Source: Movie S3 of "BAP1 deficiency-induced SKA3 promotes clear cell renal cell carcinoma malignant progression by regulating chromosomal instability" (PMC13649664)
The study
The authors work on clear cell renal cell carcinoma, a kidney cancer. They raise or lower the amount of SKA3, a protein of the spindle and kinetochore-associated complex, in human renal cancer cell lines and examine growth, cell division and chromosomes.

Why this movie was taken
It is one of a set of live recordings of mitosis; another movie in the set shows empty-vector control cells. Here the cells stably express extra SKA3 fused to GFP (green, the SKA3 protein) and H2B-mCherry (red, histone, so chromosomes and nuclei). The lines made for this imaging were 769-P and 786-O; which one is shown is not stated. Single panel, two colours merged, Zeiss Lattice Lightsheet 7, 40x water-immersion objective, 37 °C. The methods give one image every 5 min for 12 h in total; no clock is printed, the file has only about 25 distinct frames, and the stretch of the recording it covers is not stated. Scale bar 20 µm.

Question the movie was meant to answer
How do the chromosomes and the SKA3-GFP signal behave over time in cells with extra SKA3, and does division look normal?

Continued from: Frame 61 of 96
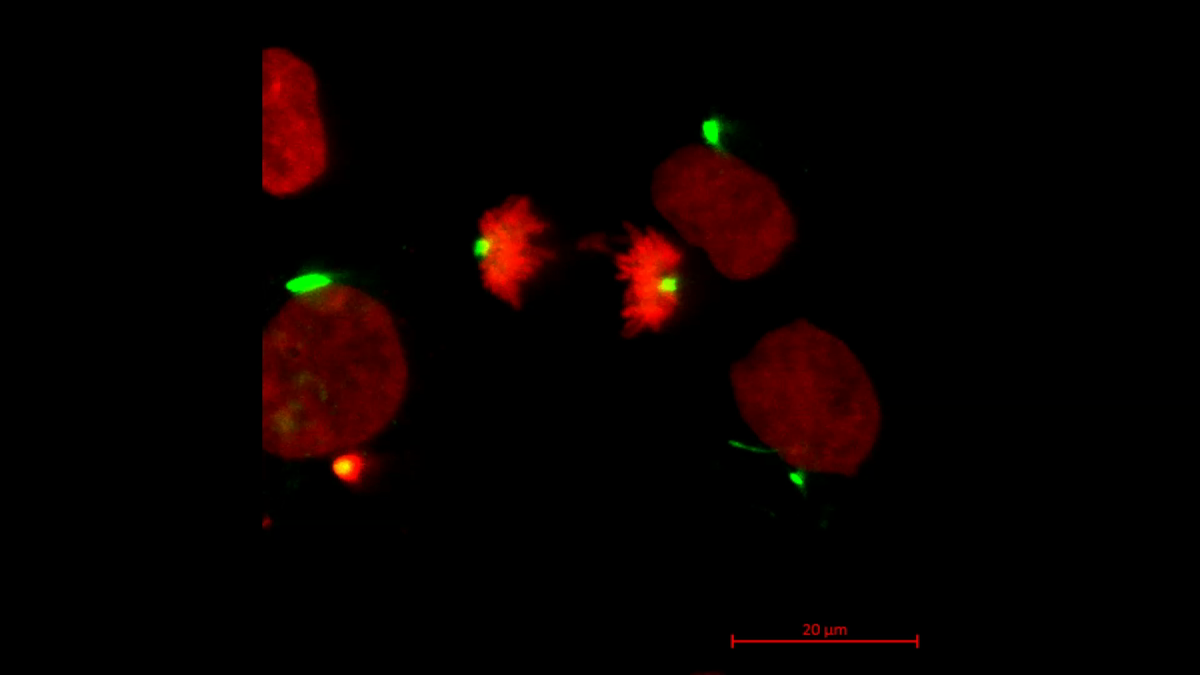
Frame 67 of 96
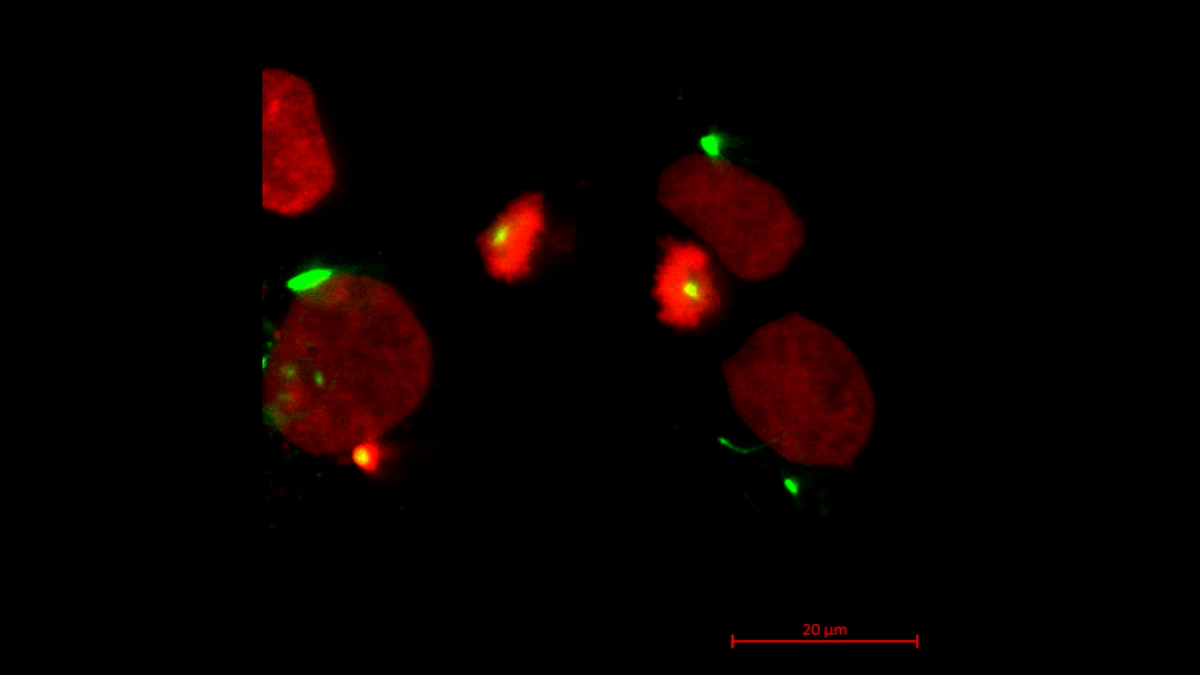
The second mitotic cell has moved into late anaphase or early telophase. Its two chromosome sets have gone from about 15 to 19–20 µm apart, while the SKA3-GFP-marked poles have spread only from about 20 to 21 µm. Most of this separation therefore looks like chromosomes closing on their poles (anaphase A), although tilt could hide some spindle elongation. Each SKA3 spot now overlaps its set, as if the pole sits against or within a cupped chromatin mass. The arms have drawn in and both sets are smoother and more compact, fitting anaphase compaction; nuclear envelope re-formation and cytokinesis cannot be judged without those markers.

The strand reaching the dim midzone chromatin has gone. A faint, blurred patch now lies beside the opposite set: if it is the same piece, a lagging chromosome becomes likelier than a trailing arm, but its identity is uncertain. No bridge is visible.

In the large interphase cell bearing the rod, more small SKA3 spots appear over and beside the nucleus, possibly aggregates coming into view as the cell shifts.

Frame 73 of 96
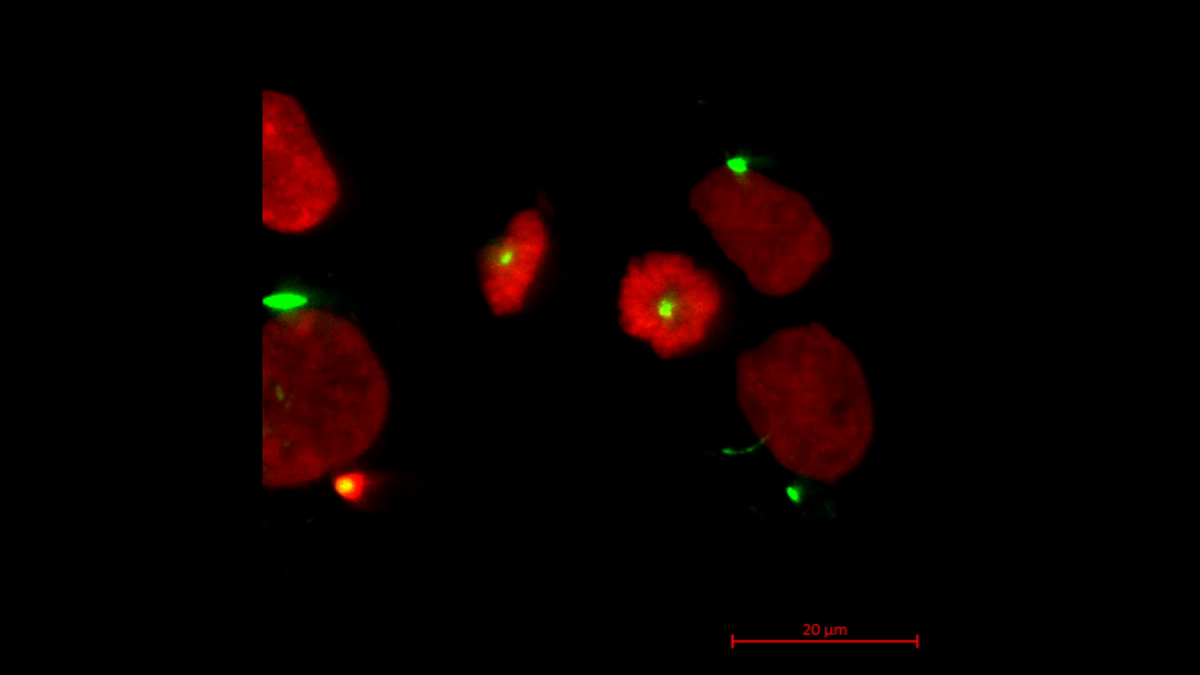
The second mitotic cell is in telophase, and its two daughter chromatin masses are probably starting to loosen. Both show dimmer H2B-mCherry than before, and one has a smoother edge. This fits early decondensation, although a focus change could also dim them.

The other daughter's chromatin has turned to face us: a side-on mass has become a lobed disc about 11 µm across, with SKA3-GFP and a little haze at its centre. Chromosomes drawn toward one pole would pack around it this way, supporting a single pole for this daughter. The SKA3 spots are now about 18 µm apart, down from about 21, more likely because the daughters tilted and shifted as the cell reshaped than because segregation reversed. Cytokinesis cannot be seen.

A dim chromatin scrap now lies at the tip of the side-on mass. If it is the earlier midzone piece, it may rejoin or form a micronucleus. No bridge is visible.

Interphase SKA3 deposits persist; fewer spots show in the rod-bearing cell as it moves partly out of view.

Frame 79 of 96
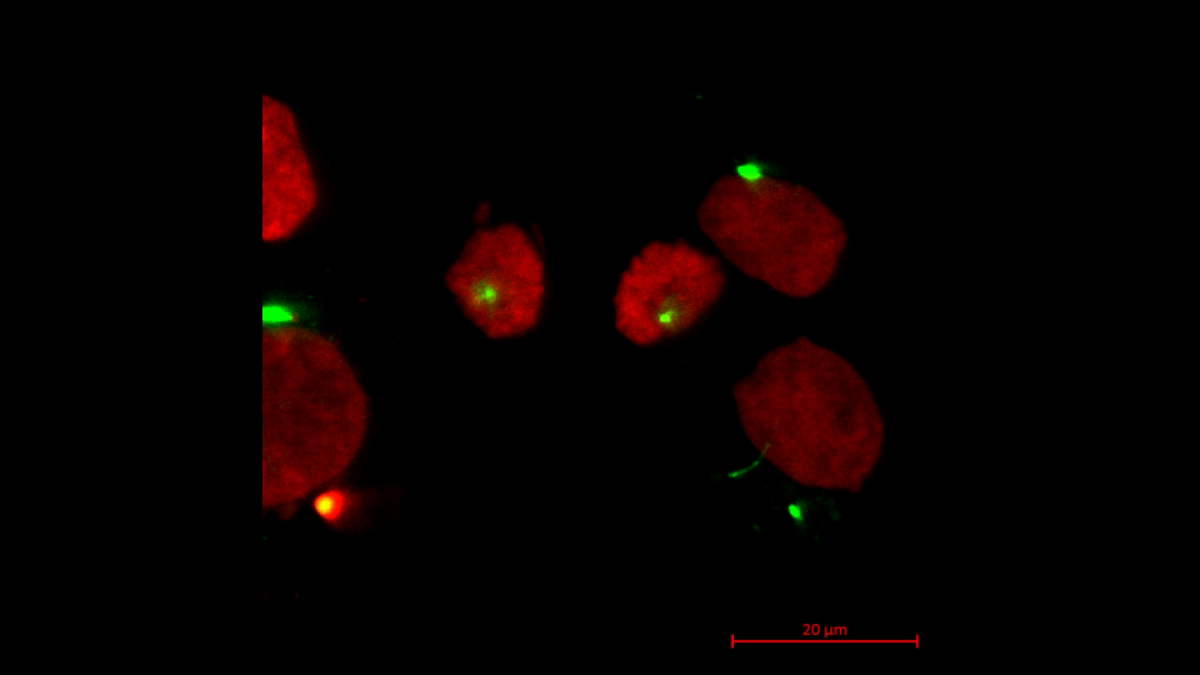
The two daughter chromatin masses continue through telophase, and the one seen side-on has turned nearly face-on, becoming a plate about 11 by 12 µm. Its apparent growth is therefore mostly rotation. Its smoother outline and dimmer H2B-mCherry still fit early decondensation, while its sister keeps a scalloped rim of distinct chromosome ends. The sister has tilted, so its SKA3 spot is now off-centre. Each mass keeps one SKA3 spot with haze in a chromatin-poor hollow, as expected if chromosomes packed around a single pole. The spots are about 19 µm apart, near their previous distance, so segregation has held.

Two dim chromatin pieces now lie just outside the turned daughter: a rounded body about 2 µm across and a thin sliver along its edge. The sliver may be the earlier scrap. The rounded piece makes a micronucleus plausible, but a protruding lobe in another plane could look the same, and no envelope marker is present. No bridge links the daughters.

The interphase SKA3 rod, patches and thread persist.

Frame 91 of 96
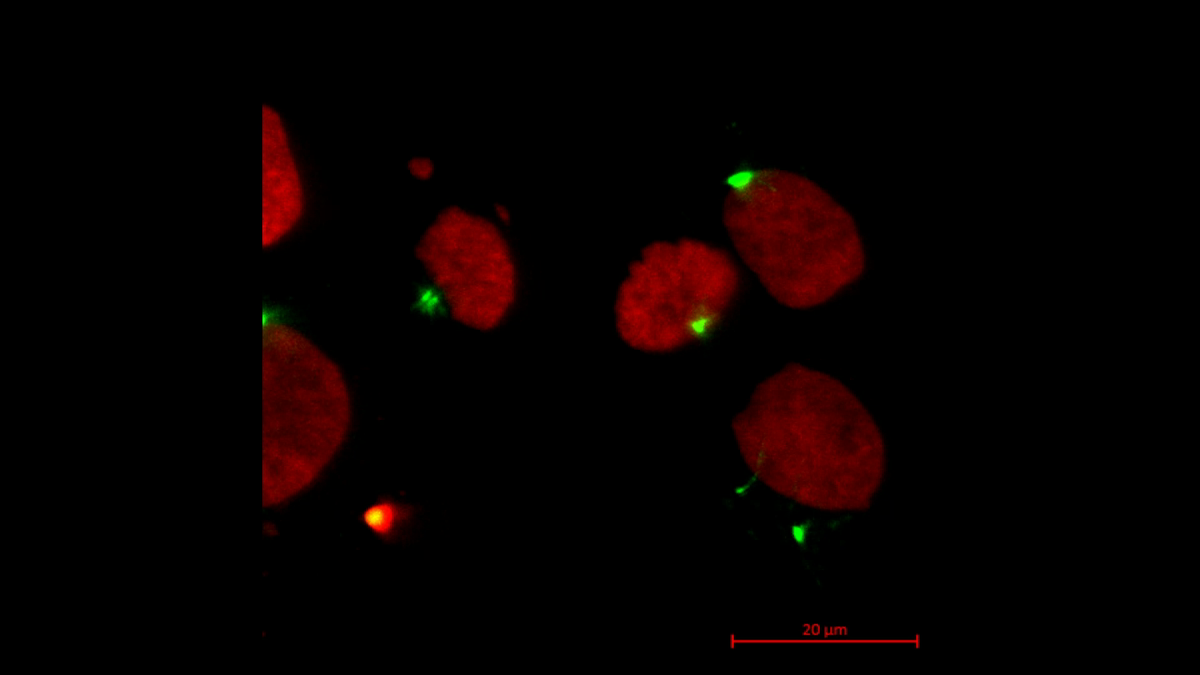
The two daughters are leaving mitosis and reorganising into separate interphase-like cells, one apparently with a micronucleus. Their nuclei have moved from about 18 to 22 µm apart, probably as the cells respread. Both chromatin masses look more even: one is smooth-edged, while its sister has grown to about 12–13 µm but still has a lobed rim, suggesting slower decondensation, though tilt contributes.

The smoother daughter's SKA3-GFP has emerged from over the chromatin into the cytoplasm, opening into a burr 3–4 µm wide with short radiating strands. This fits microtubules around the inherited pole and suggests that some interphase patches arise this way.

The rounded chromatin body, 2–3 µm across, first stayed beside this nucleus, then separated by a gap of about 4 µm. It carries roughly 4% of that nucleus's H2B signal in this view. This argues against a protruding lobe and fits a micronucleus holding one or a few chromosomes or fragments; in other cells, micronuclei form from lagging chromosomes or unsegregated fragments (PMC6505630). The sliver remains at the nuclear edge. Missegregation is therefore likely, but one cell cannot attribute it to excess SKA3.

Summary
SKA normally helps kinetochores hold microtubules, so that chromosomes align and sisters separate evenly. In these SKA3-overexpressing cells, one cell divided into two. Its chromosomes formed a prometaphase rosette by frame 13 and congressed between two SKA3-GFP-marked poles (frames 19–43). They formed a plate at frames 43–55, separated by frame 61, closed on their poles by frame 67 and decondensed through frame 91. The movie holds 16 distinct images; if they are consecutive 5-min exposures, rosette to anaphase took about 40 min and the movie covers about 75 min, but this spacing is not stated. SKA3-GFP was brightest at the poles and adjoining spindle, with a faint speckle over the plate and anaphase sets, and each daughter inherited one focus. Interphase cells kept cytoplasmic SKA3 rods, patches and threads.

A second mass, at the field edge, went from a ragged band to a smooth, dimmer nucleus. It was most likely a daughter leaving mitosis; its sister was never in view.

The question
The movie answers this largely. The main mechanics look normal: the chromosomes aligned (frame 49), split into similar sets (61) without a visible bridge, and formed two nuclei (91). The spindle worked as bipolar, despite a third SKA3 spot at frames 13–19 that probably joined one pole; another SKA3-GFP cell in the set shows the same merging. There is no sign of delay: with the same assumed spacing, the empty-vector cell took about 50 min from prometaphase to anaphase.

Segregation was probably not clean. Dim chromatin lay in the midzone at frame 61 and beside one set at 67, and two small bodies sat near that daughter from frame 79; one stood clear of the nucleus at 91. This sequence fits a lagging chromosome becoming a micronucleus, though the pieces were not followed continuously. A much fainter body, present near this cell since frame 1, was still separate from the midzone piece at frame 67, so it is not the likely source. The empty-vector cell shows no such midzone piece in its view, but its recording stops before nuclei reform. One cell per condition cannot show an effect of extra SKA3.

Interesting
1. SKA3 was far brighter at poles than on chromosomes, and one daughter's focus opened into a radiating burr (frame 91). Tagged SKA1 is also reported at centrosomes, spindle microtubules and kinetochores (PMC4821802), so the pole signal need not be abnormal, but its dominance here may reflect excess protein near centrosomes. The pole pattern is clear; its cause is not, and the faint plate signal is only probably kinetochores. Pericentrin and CENP-C co-staining, with GFP-only and endogenously tagged SKA3 controls, would test this.

2. Interphase cells held a lasting rod about 5 µm long and flexible threads, one of which persisted after losing contact with its patch. The threads are probably SKA3-coated microtubules, perhaps unusually stable bundles; the rod may be a bundle or an aggregate. My confidence is moderate for the threads and low for the rod. Tubulin imaging, nocodazole or cold treatment, and FRAP would distinguish these.

3. The rounded chromatin body near one daughter (frames 79–91) is probably a new micronucleus from a lagging chromosome or fragment; an older micronucleus that escaped the spindle, or debris, is less likely. My confidence in its origin is moderate. Faster whole-volume tracking from interphase, with centromere and lamin markers, would reveal it; counts against control cells would test dependence on SKA3.

